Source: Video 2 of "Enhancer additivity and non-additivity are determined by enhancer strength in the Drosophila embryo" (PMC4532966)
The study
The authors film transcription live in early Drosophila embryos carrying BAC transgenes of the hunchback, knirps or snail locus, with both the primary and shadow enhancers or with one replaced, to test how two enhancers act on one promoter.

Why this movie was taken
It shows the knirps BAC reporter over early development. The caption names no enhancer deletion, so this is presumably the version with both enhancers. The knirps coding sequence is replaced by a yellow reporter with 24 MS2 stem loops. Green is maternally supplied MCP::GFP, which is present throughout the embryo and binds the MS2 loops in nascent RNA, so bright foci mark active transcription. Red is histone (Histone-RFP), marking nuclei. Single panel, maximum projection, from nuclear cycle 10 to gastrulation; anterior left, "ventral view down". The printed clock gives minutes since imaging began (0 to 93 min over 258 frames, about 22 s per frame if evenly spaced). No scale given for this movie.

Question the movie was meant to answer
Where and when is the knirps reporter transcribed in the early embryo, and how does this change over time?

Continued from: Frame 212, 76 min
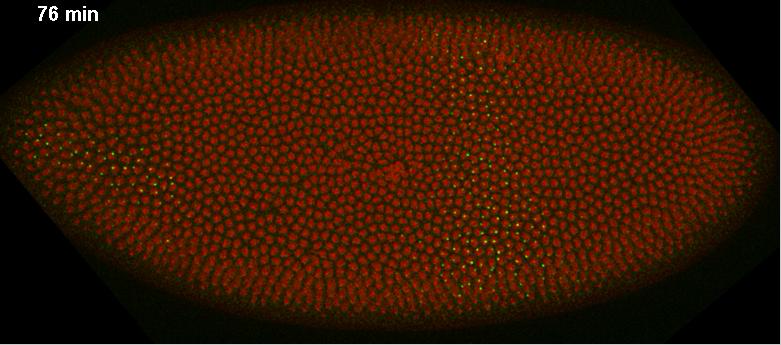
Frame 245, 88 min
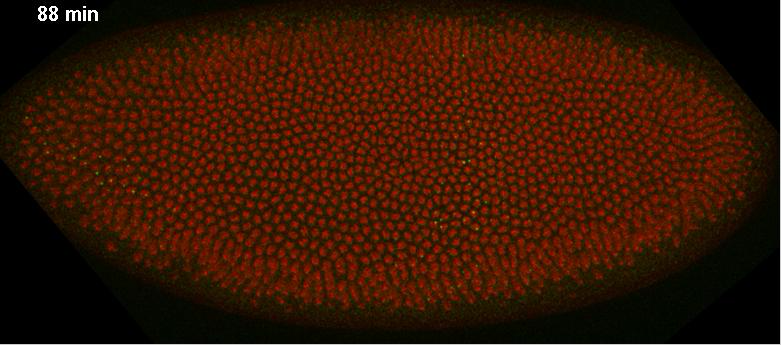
The embryo is winding down knirps reporter transcription late in cycle 14, and the head declines first. From about 76 to 80 min head foci fell by roughly a third while the abdominal band was still near its recovered level. That recovery held until about 78 min, and the band's MCP::GFP foci then thinned steadily, lost mainly from the rear and both flanks. By 88 min only about a dozen mostly dim band foci remain, toward its front and centre, and a similar number in the head. Chromatin stays in interphase, so mitosis is not the cause; waning activator input or stronger repression probably lets loci start less often, until nascent transcripts finish and the foci fade. Both domains decline, unlike the fall by 64 min, but on slightly different schedules. Nuclei moving deeper, or bleaching, could contribute, but nuclei remain clear and MCP::GFP still outlines them.

Nuclei on the lower flank have drawn inward from the edge and crowd together, leaving a wider nucleus-free rim. That fits late cellularization or early gastrulation movements, though no furrow is visible.

The mid-embryo clump shrank and vanished by about 84 min, leaving a gap that neighbours nearly closed, probably again by nuclear fallout.

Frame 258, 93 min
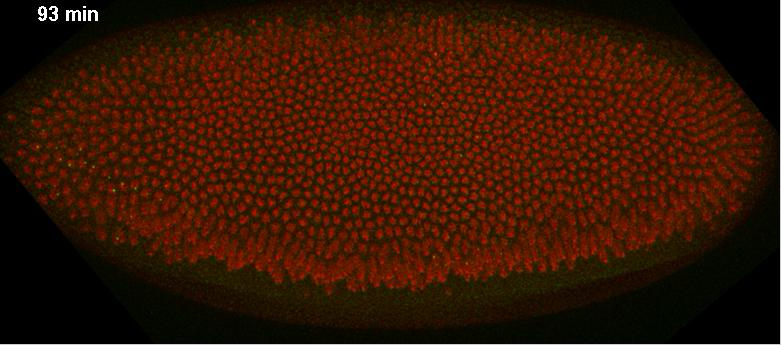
The embryo is beginning gastrulation, and the knirps reporter's abdominal band is almost off. MCP::GFP foci fell from about a dozen to well under ten by 90 min and now to one clear focus and a few doubtful ones. Nuclei there remain in interphase and fairly sharp, so mitosis does not explain this; most loci have probably stopped initiating, although nuclei moving slightly deeper could hide the faintest foci. About a dozen head foci persist, unchanged since 88 min. The head therefore levels off after its earlier fall while the band runs out, supporting separate control of the two domains.

Along the lower flank, elongated nuclei withdrew further, by several percent of embryo width, and crowded together. The nucleus-free rim widened first toward both ends, then joined along most of the flank by 92 min. Its MCP::GFP haze shows it is still cytoplasm. The opposite edge barely changed, strengthening the ventral assignment. In other work, Twist and Snail drive myosin-based apical constriction of ventral mesoderm, shifting its nuclei basally; that probably explains this rim, although membranes and a furrow are not visible.

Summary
The embryo is a syncytium whose nuclei read position-dependent regulators, but each mitosis interrupts that reading. Nuclei were sparse at 0 min and then passed through four mitoses, presumably 10 to 13, near 3–7, 12–16, 22–30 and 37–50 min; the later ones clearly swept from both poles toward the middle. MCP::GFP foci, reporting nascent knirps reporter RNA, vanished as chromatin condensed and returned minutes after it decondensed, so every cycle restarted transcription.

Output grew as interphases lengthened. One or two nuclei fired at 1–3 min in cycle 10, about a dozen at 10 min and nearly twenty by 22 min, then an abdominal band and head group formed by 35 min. As it filled in, the active zone's rear limit drew forward, from almost 90% of embryo length in cycle 11 to about 73% by cycle 13. In cycle 14 the band rebuilt from the presumed ventral flank at 47–52 min, filled by about 55 min, narrowed, dipped near 70 min, recovered slightly by 76–78 min and was almost off at 93 min. About a dozen head foci persisted while ventral nuclei drew inward, probably as gastrulation began. Activators and gap repressors probably set the domains; neither was imaged.

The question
The knirps reporter is transcribed in a posterior abdominal band and an anterior head patch, while mid-embryo and posterior-pole nuclei stay almost silent from cycle 12 on. The movie answers where and when clearly, and how the pattern changes well. Isolated firing starts at about 1 min, sparse posterior firing reaches about a dozen nuclei at 10 min and anterior foci join by 22 min; both domains are recognizable at 35 min and reach their cycle 13 peak near 37–38 min. They go silent by about 44 min, rebuild by 50–52 min and reach their overall peak near 55 min. The head starts its final decline at about 76 min and levels off; the band follows from 78 min and nearly disappears.

It answers only partly at the edges: the ventral side is inferred, part of the surface is out of view, and late depth changes may dim foci. One genotype cannot separate the enhancers' contributions.

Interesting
First, the abdominal band restarted on the presumed ventral flank about one and a half minutes before the opposite flank in cycle 14, although the flanks decondensed within about half a minute of each other; a smaller lead appeared in cycle 13. Dorsoventral input, such as Dorsal, may change when loci fire. I am confident of the bias, unsure of its cause; film the reporter in embryos with altered Dorsal, aligning each nucleus to its mitotic exit.

Second, the band fell to about two-fifths of its peak number of foci by 70 min, then regained about a quarter of what remained, without mitosis, while head foci persisted. This could be a handover between enhancers or a shift in repressors. I am sure of the fall and only moderately sure of the small recovery, because nuclear depth may contribute; compare single-enhancer BACs with depth-corrected imaging and repeat embryos.

Third, two anterior nuclei were joined in a dumbbell by 11 min, condensed as one linked chain at 13 min and became oversized; one formed a probable chromatin bridge at 30 min, and gaps opened at the site near 50 and 52 min. Segregation failure, probably from the first mitosis filmed, followed by nuclear fallout is likely for the fault, less certain for the loss. Image deeper with spindle and DNA-damage markers, and test whether Chk2 loss keeps such nuclei at the cortex.

